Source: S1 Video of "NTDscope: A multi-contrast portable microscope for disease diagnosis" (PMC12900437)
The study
The authors present a portable microscope built from mobile phone components and test it on several kinds of sample, including blood with filarial parasites, parasite eggs in urine and stool, and molecular assays.

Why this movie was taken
It is an example of the blood test. Finger-prick blood from a human patient in Cameroon infected with the filarial worm Loa loa (calibrated thick smear count 4,001 microfilariae per ml) was drawn into a disposable rectangular capillary (channel 4 mm wide, 200 µm deep) and filmed without staining. This is one field of view, the fourth of seven along the capillary, covering about 5 µl of blood. There is one panel and no fluorescent marker; illumination is probably brightfield, though not stated for this clip. Methods describe five-second videos with the capillary moved only between fields; the file has 125 frames and no printed clock. Filarial worms are given as about 100 µm or longer. Scale bar 1 mm.

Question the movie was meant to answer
In unstained whole blood filmed for a few seconds, is there any visible sign of microfilariae, and if so, where in the field and how much?

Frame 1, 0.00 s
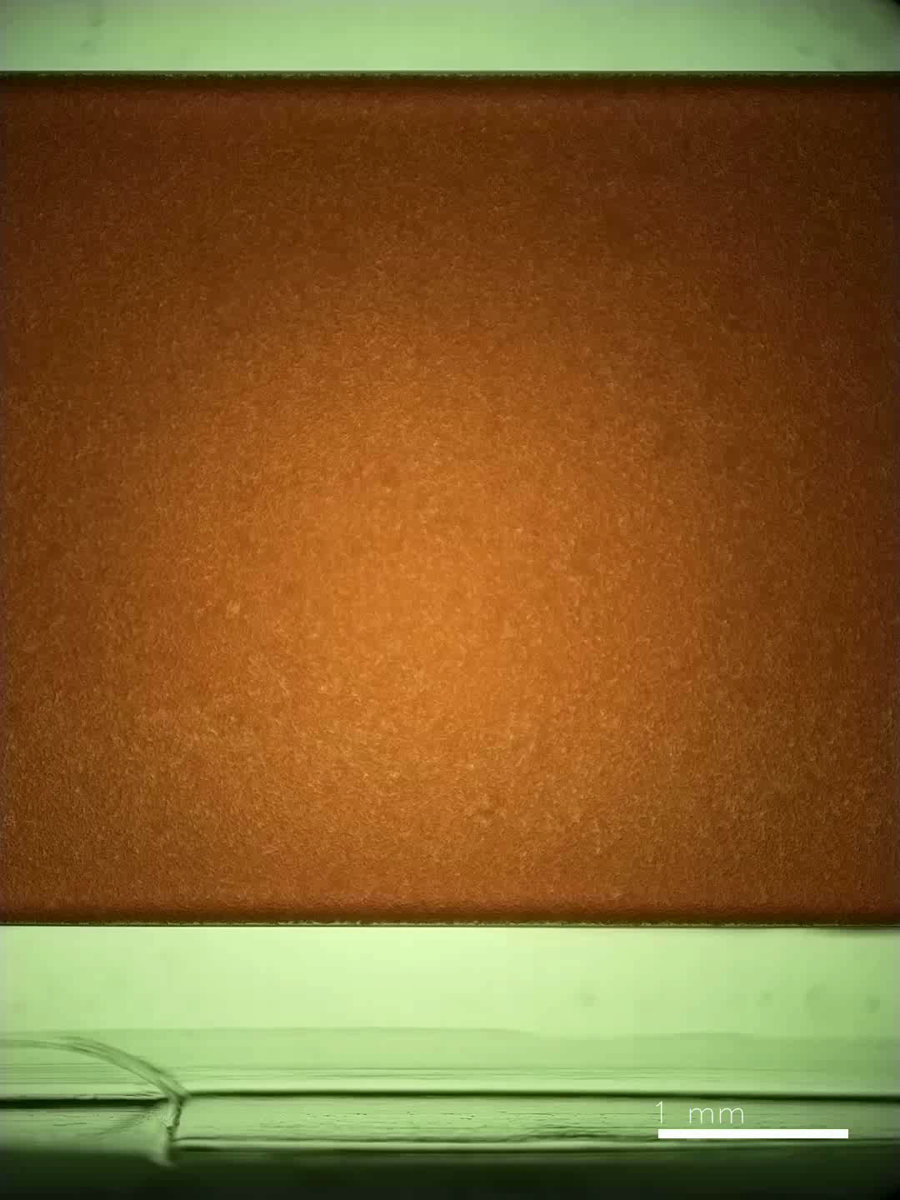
This is fresh, undiluted human blood from a person infected with *Loa loa*. Adult worms live in connective tissue under the skin and release microfilariae, which circulate in the blood mainly by day (PMC9647901), where biting *Chrysops* flies can pick them up. From other work, each larva is roughly 250 µm long but only about as wide as a red cell, and it thrashes by bending its body with longitudinal muscles. In a 200 µm layer, tightly packed red cells absorb and scatter light, so a slender, nearly transparent larva is easily hidden. A live one should still betray itself by pushing red cells aside, and the following seconds test for that local stirring. At 4,001 per ml, about 17 larvae are expected in the roughly 4.3 µl in view by the scale bar (20 if it holds the stated 5 µl), if they are evenly mixed.

Here the blood fills the channel from wall to wall, with no large clot or clear plasma layer. Its fine mottling of paler flecks and short streaks probably marks plasma gaps between red cells, perhaps stacked into rouleaux; single cells are not resolved. I cannot identify a worm outline. That does not argue against infection, because one still frame cannot show whether any patch of blood is being moved from within.

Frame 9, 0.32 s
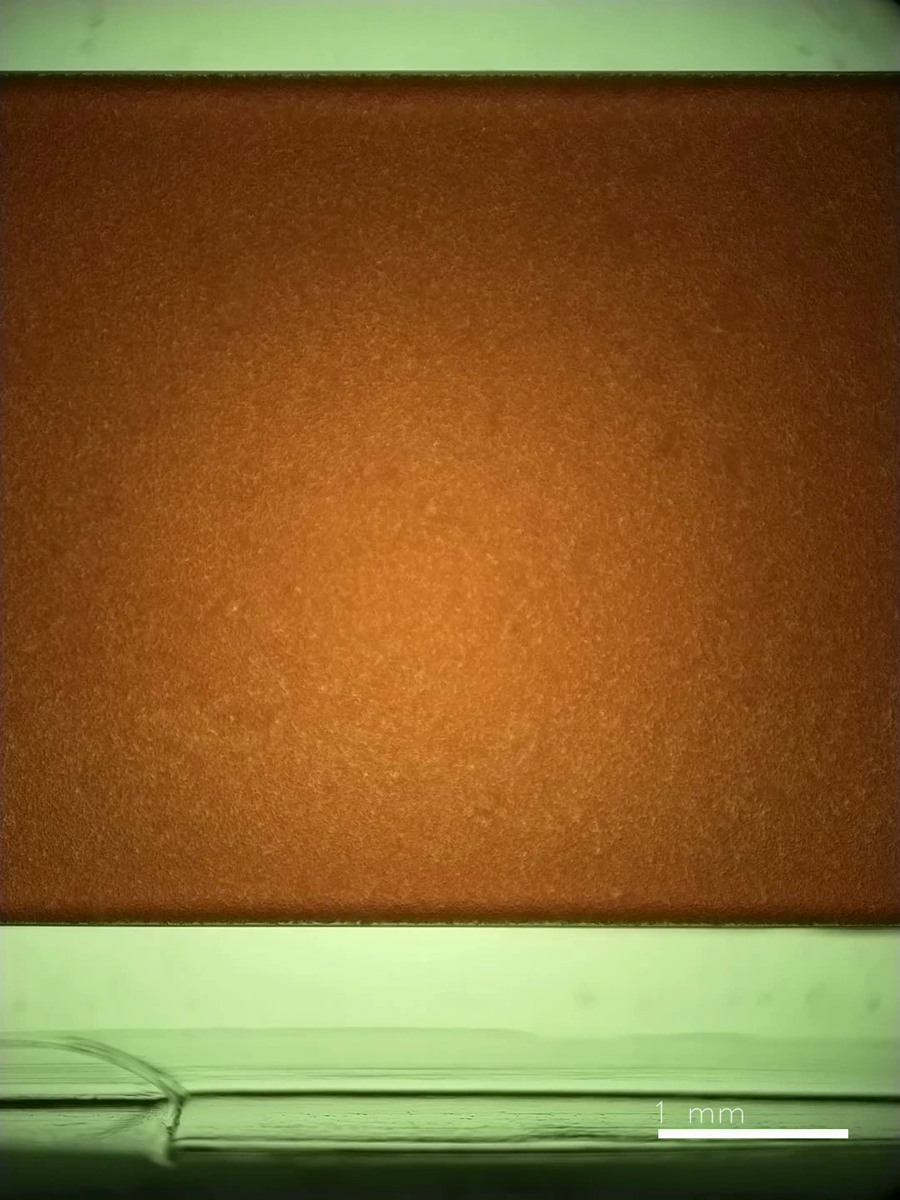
The blood as a whole is at rest, but small patches within it are already being rearranged. Most recognisable pale flecks, including the small cluster toward the lower wall, keep their positions for a third of a second, so there is no bulk flow. Against that still background, two dozen or more separate spots change at least five times as much as the quiet blood between them. Local stirring by thrashing larvae is the likeliest cause, because red cells packing passively should change everywhere alike.

Among the strongest are a site about 1.1 mm from the lower wall, where a dark patch starts to gather beside a fixed fleck, and another about 0.7 mm from it toward mid-channel. A pale fleck near the middle of the channel also enlarges, as if a plasma gap were opening between displaced red cells. The video sharpens in its first few frames, so this early stretch alone is not conclusive: the same places need to go on changing.

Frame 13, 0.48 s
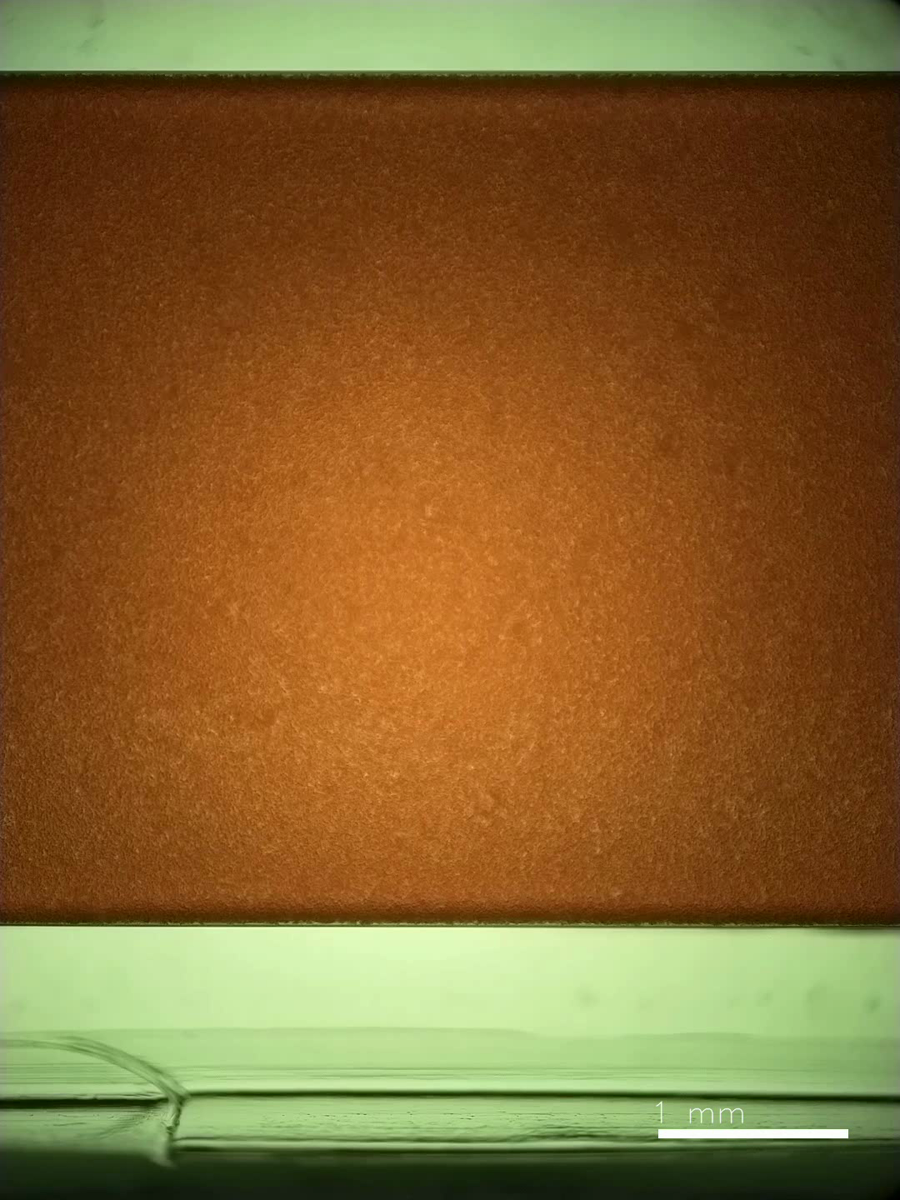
Red cells are now being crowded together at separate places in otherwise motionless blood. Below mid-channel, about 1.5 mm from the lower wall, a small dark patch that was barely present at 0.32 s deepens and widens from about 0.04 to 0.07 mm by 0.48 s; I will call it the first patch. Another, about 1.4 mm from it and 1.1 mm from the lower wall, broadens over the same frames. Darkening would mean more haemoglobin in the light path, as when cells are pushed together.

A bending microfilaria could do this within a tenth of a second, and both patches are shorter than a larva, so each could mark one active bend. The pale flecks around them stay put, so the push is local. White cells could not do it: from other work they crawl only a fraction of a micrometre per second. No body outline is visible, so the worm is inferred from the cells it seems to move.

The central fleck holds its place through this short stretch.

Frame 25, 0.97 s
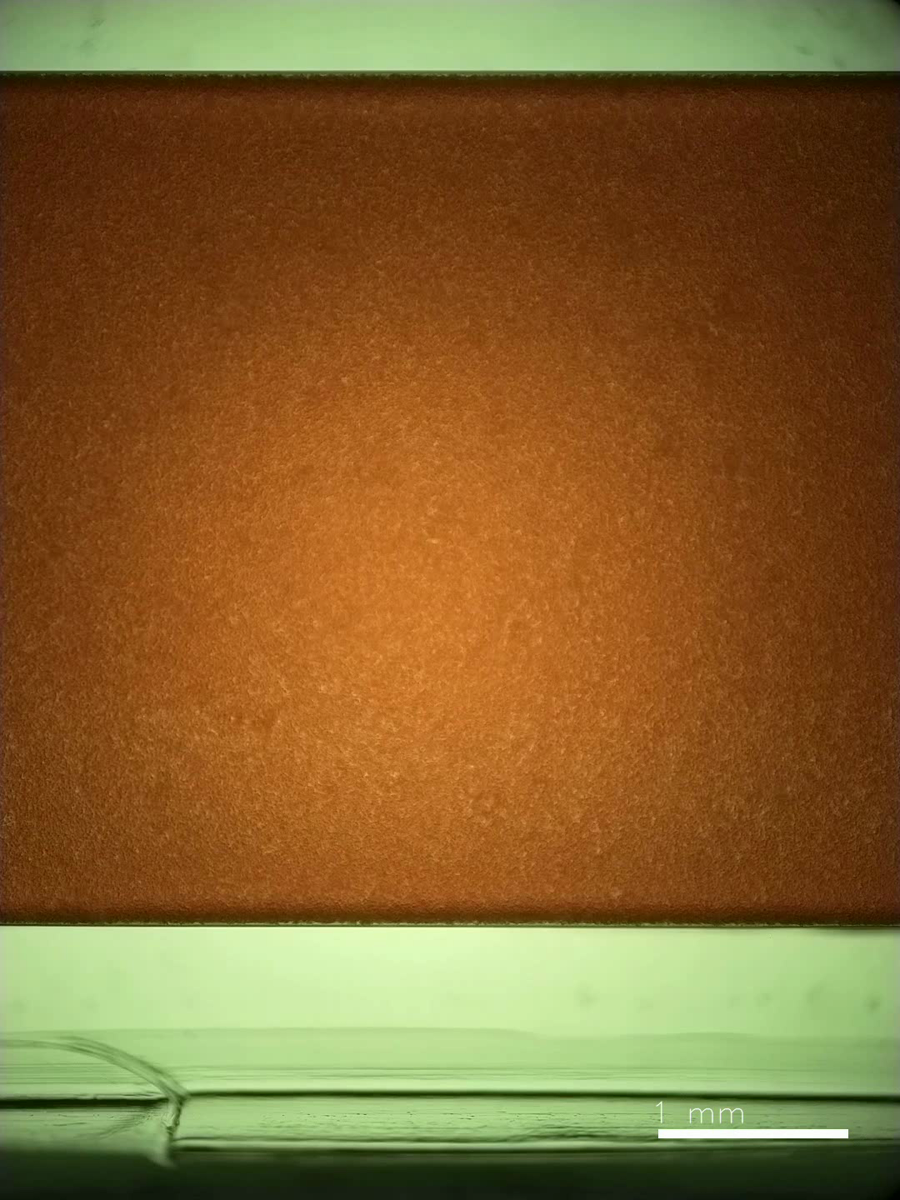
The blood still isn't flowing, yet the first patch is reshaped over this half second, as expected if a living larva is bending among the red cells. It lengthens from about 0.07 to 0.11 mm and gains a second dark lobe toward the lower wall, while a pale streak beside it, probably a plasma gap, is bent around it. A mark on the capillary or a standing crowd of cells would not do this.

The central pale fleck changes too. It shrinks from about 0.65 s, and by 0.9 s another, about 0.16 mm nearer the lower wall, has brightened: one plasma gap closing as another opens. That exchange is gradual and leaves the surrounding mottling alone, so a larva pushing cells aside explains it better than a general softening of the image.

About 50 spots spread over the field now stand out as changing, and most of those active just before are active again nearby. That repeat is the sign a single flicker could not give. Larvae are therefore very likely moving here, although no body is seen.

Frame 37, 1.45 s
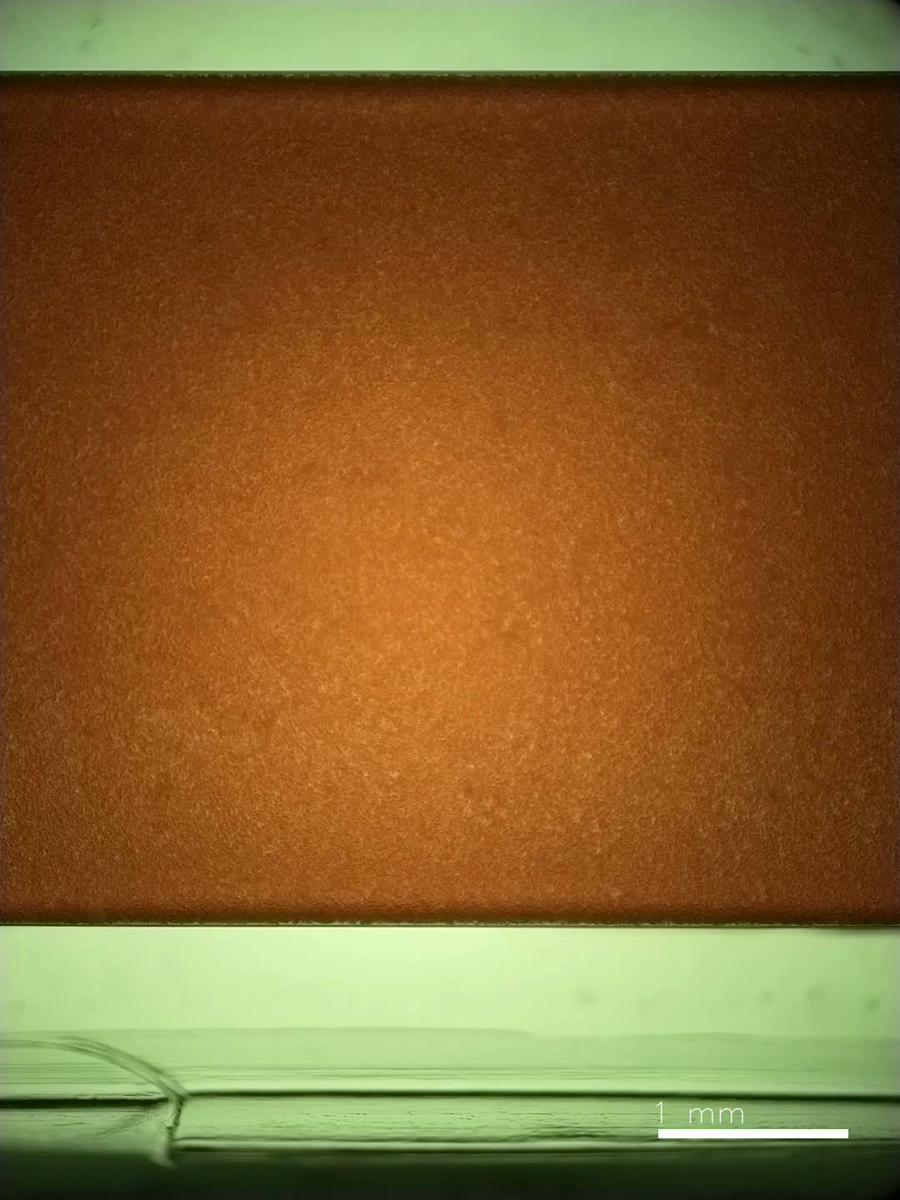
The red cells still aren't flowing, but two patches change shape as though larvae were bending in place. The dark core of the first patch shifts about 0.05 mm toward the lower wall. The other, about 1.1 mm from that wall, puts out a thin dark tail across the channel from about 1.25 s, reaching about 0.2 mm overall, close to a larva's length. A pale fleck 0.15 mm from it disappears, so a plasma gap has closed nearby. Cells crowding along part of a straightening body would look like this; a slender body itself contributing to the shadow is possible but a guess.

The blood around the old central fleck also keeps changing, mostly on the side toward the lower wall. Over the field some 45 spots change clearly more than their surroundings.

This is how such larvae are counted elsewhere: a phone microscope uses video to identify the motion of *Loa loa* microfilariae (PMC5499985). About 17 larvae are expected, and one larva may stir several spots, so the spots are not a count.

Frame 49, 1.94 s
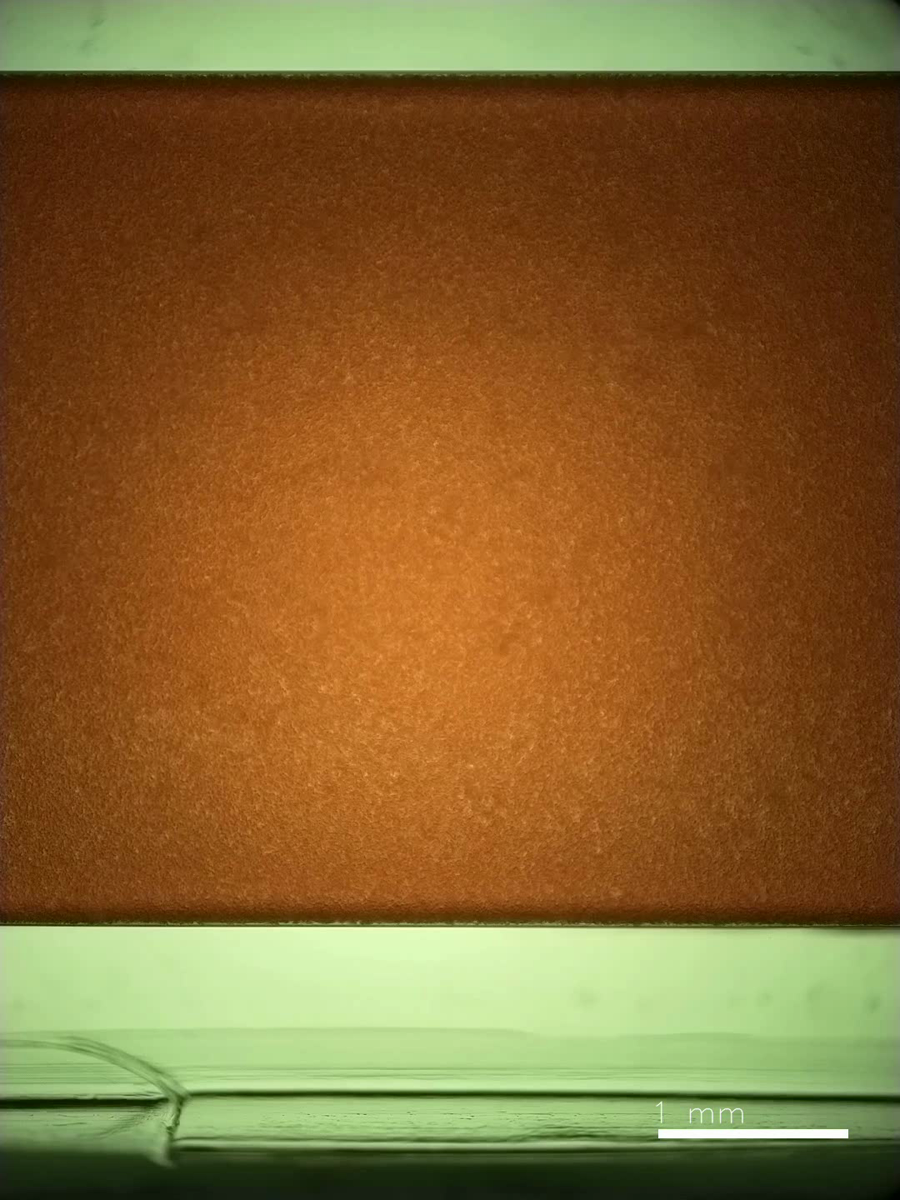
Local stirring continues in blood that is otherwise at rest. The dark core of the first patch moves about 0.07 mm toward the lower wall in half a second and leaves a paler trace where it was, while flecks a few tenths of a millimetre away keep their places. That is displacement, not a standing aggregate: a living larva shifting its bend is the likeliest force.

The tailed patch nearer the lower wall narrows and pales, as if crowded cells were spreading again, and the blood about 0.25 mm from it, one body length away, starts to change instead. The same animal moving on could explain both, but I can't trace a body between them.

About 50 spots change over the whole width of the channel, and 60% of those active in the previous half second are active again within 0.13 mm. At about 5.3 µm per pixel, a larva's width and a one-cell displacement are each only a pixel or so, so gentle movements are probably lost and only the stronger bends show.

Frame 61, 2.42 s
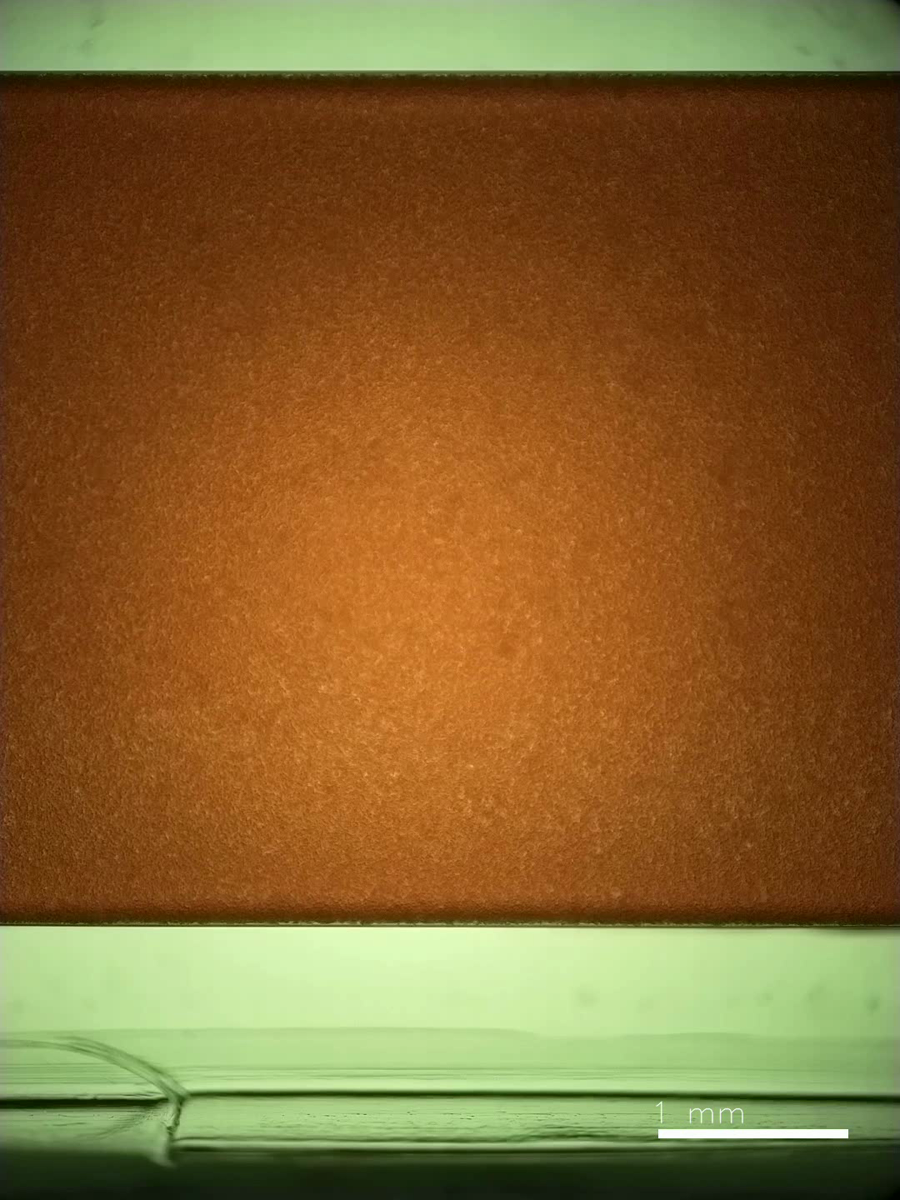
The stirring now shifts between sites. The first patch nearly stops moving but becomes darker and broader, about 0.14 by 0.08 mm, as if red cells were still being packed against it. It has travelled about 0.1 mm since it formed, so it is not a mark on the glass.

Other places are more active. Just above mid-channel and about 1.4 mm from the first patch, a dark core shifts about 0.06 mm toward the lower wall. Two faint dark spots also gather about 0.9 mm along the channel from the first patch. Each would fit a separate microfilaria bending among packed red cells, since they lie several body lengths apart.

Settling doesn't explain these changes. From other work, red cells and small rouleaux sink only about a micrometre or a few per second, and sinking should alter the whole pattern alike; here most pale flecks keep both position and brightness between the active spots.

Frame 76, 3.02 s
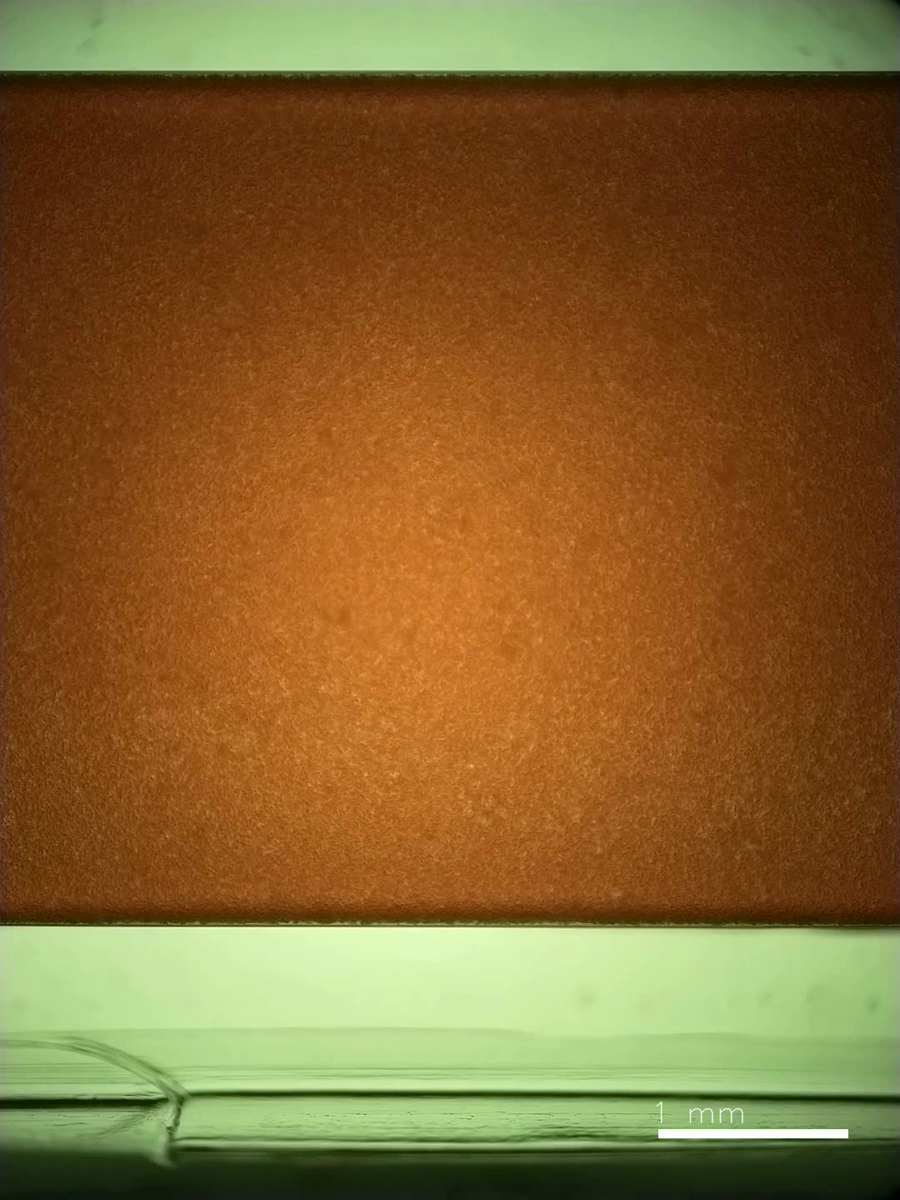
A second patch of crowded red cells forms about 0.9 mm along the channel from the first, most likely where another larva is bending. At 2.42 s it is two faint dark spots; by about 2.8 s they have gathered into one compact patch of about 0.1 by 0.07 mm, with a thin oblique tail trailing toward the upper wall. It reaches its place within half a second and stays there to 3.02 s, roughly twice as dark as at the start. The tail is as fine as a slender body would be, but it is too faint to call a worm.

The first patch holds its place and lightens slightly, and a fainter spot between the two comes and goes. Elsewhere the changes are as strong: about 50 spots alter clearly more than the quiet blood, several of them between the first patch and the lower wall. A coiling larva pressing cells together explains a patch that forms and then holds; the lack of back-and-forth at this one site only means it is not thrashing fast there.

